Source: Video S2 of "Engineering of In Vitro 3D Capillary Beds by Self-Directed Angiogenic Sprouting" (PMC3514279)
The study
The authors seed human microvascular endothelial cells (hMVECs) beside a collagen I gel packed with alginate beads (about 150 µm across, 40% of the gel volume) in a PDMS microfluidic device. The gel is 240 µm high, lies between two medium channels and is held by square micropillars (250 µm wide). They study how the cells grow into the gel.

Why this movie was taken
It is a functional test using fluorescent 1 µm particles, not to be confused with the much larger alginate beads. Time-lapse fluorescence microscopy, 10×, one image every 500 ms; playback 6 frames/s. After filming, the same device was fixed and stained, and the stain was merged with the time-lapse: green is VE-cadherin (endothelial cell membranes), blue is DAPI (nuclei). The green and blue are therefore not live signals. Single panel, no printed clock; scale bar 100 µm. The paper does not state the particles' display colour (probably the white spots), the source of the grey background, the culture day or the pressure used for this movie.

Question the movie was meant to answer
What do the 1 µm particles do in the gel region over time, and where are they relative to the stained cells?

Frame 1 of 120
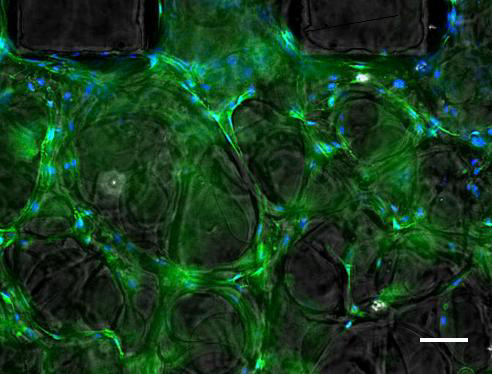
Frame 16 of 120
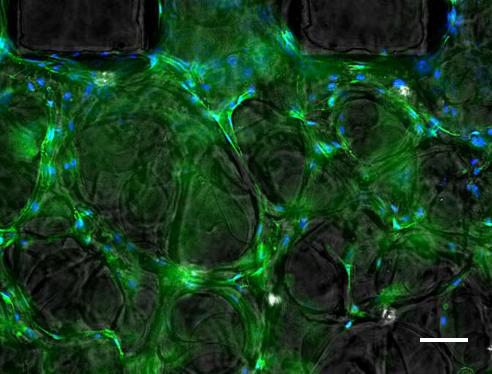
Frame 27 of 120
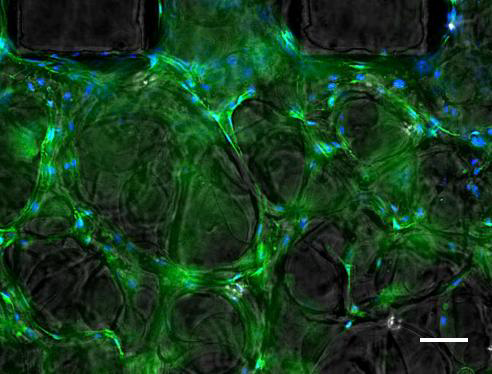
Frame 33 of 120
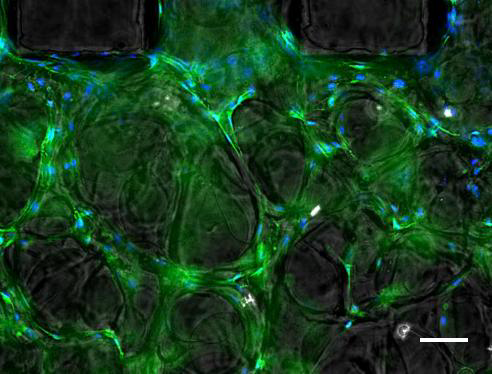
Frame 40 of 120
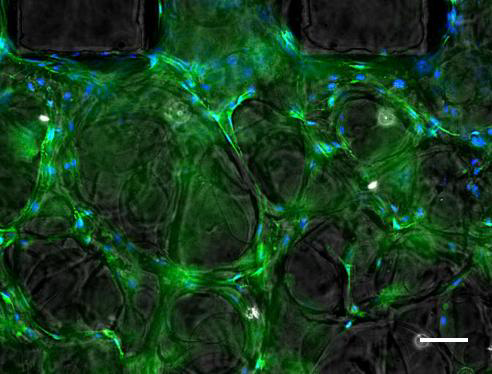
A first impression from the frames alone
Focus appearance on a shared projected path seems to predict the later branch. Seen: five clusters follow almost the same projected path along this margin. Three nearly fade into faint rings (frames 4-14, 50-62, 99-114) and then enter the bright junction. Two stay more visible (frames 58-69, and a very bright ring at 86-97) and turn off into side lanes around the small bead. Inference: apparent mixing in projection may hide stacked streamlines, with depth upstream setting the exit, as expected in laminar flow. Cluster size or brightness could confound this, and n is only five.

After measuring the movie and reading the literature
Beads keep their order through a fork
In one film, four of five tracer beads run along the same line as seen from above, yet the size of all five beads' out-of-focus rings there (a likely sign of depth) matches the order in which they leave around the next gel bead, though for those four their sideways order further upstream matches equally well.

What is missing comes first. Depth was never calibrated, only one fork in one film shows this, and neither of the other two movies contains flow. One test also came out against the strong form of the idea: for the four beads that share a path, sideways position further upstream predicts the exit as well as ring size does.

The film shows 1 um beads carried through an engineered capillary bed whose spaces are set by packed alginate beads. Five run along the lower margin of a large bead group and then divide around a smaller bead. The first reader thought faint ones entered the bright junction and visible ones turned off. Tracking shows otherwise. The fifth bead, faint upstream, touches the junction and then turns down the left lane at frames 117-120. The first stays 20 um or more to one side, so only four of five share the path. Diffraction rings suggest single beads out of focus rather than clusters.

Ring size does better than faintness. From outer right to outer left the beads leave in the order T1, T2, T5, T4, T3. Their ring radii 20 px along the path are 13.0, 12.0, 10.7, 9.9 and 8.7 px, the same order in 5 of 5, and this holds at seven gates. T4 and T5 are barely separated. A fixed-threshold measure swaps a pair at some gates. Peak and mean brightness correlate too, as defocus would cause; total intensity correlates among the four only because one bead is brighter.

Before the overlap, T2, T5, T4 and T3 lie side by side in the same order, about 4 px apart. In the overlap that sideways order is lost (rho 0.4 at the 20 px gate) while ring size carries it; downstream it returns. The simplest account is laminar flow in a tall gap that stacks neighbouring streamlines in depth and spreads them again. Seen are paths, rings and exits; depth and flow are inferred. Slow change in flow is not excluded (rho 0.60 with time), although T2 went right while T3 went left. Chance is 1 in 120 at best, for an order noticed after looking.

The paper reports only that particles perfuse connected vessels; none of the eight figures opened plots particles. The nearest work I opened shows height choosing the branch in engineered two-depth channels; ring imaging for depth is established. What is left is a small, testable case in a cell-lined, bead-templated bed.

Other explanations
1. Lateral entry position fixes the exit and ring size merely follows (0.4 as a description of what predicts exit; compatible with the best explanation, because a streamline has both coordinates). For: exact order in 4 of 4 before the overlap. Against its being visible at the fork: no lateral order at s=20, rho 0.4.
2. Slow drift or switch of flow with time (0.08). For: passage order right, right, left, left, left; T3, T4, T5 move back toward the right; rho 0.60. Against: T2 goes right while T3 goes left; T3-T5 run opposite to the T2-to-T3 step.
3. Chance (0.07): 1/120 to 2/24 depending on tracks and sides counted, before correction for looking.
4. Particle size, aggregation or brightness (0.04). For: total intensity rho 0.8 among T2-T5 at s=20-50. Against: that rests on T4; four beads are close in intensity, and the brightest sits fourth, not last.
5. Scattering by alginate beads changes the rings (0.02). Against: T2-T5 cross nearly the same pixels with different rings.
The probabilities are not exclusive.

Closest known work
PMC6632020 (passages read), nearest: in dual-depth lattice microchannels, beads near the bottom enter the shallow separation channels and those near the ceiling stay in the main channel, seen by confocal. Same: height selects branch in laminar flow. Differs: engineered two-depth channels and size sorting. Left as new here: the relation in a cell-lined, bead-templated capillary bed (n=5, one fork), with order passing from sideways to ring size and back.
PMC4557086 (passages read): ring imaging of out-of-focus 1 um beads gives 3D position in a 140 um deep channel. Same optics, no fork.
PMC4065105 (passages read): separation surface and skewed profile govern red-cell partition at successive forks; sideways only.
PMC7619689 (passages read): theory and simulation of deterministic streamline routing in 3D fracture networks.
Abstract openings only: PMC9246883, PMC9250523, PMC10116810.

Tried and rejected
Faint versus visible: rejected, wrong in 1 of 5 (T5). Depth as the only predictor: rejected, earlier lateral position does as well in 4 of 4. Total intensity, time and speed: weaker over all five. Second fork above the right-hand bead: 2 compact objects went left and 1 that grew a large faint ring went right, but lateral starts differed and the ring grew mostly after parting, n=3, not counted. Absolute depth: assumed NA only. One script failed on a formatting error and was rerun.

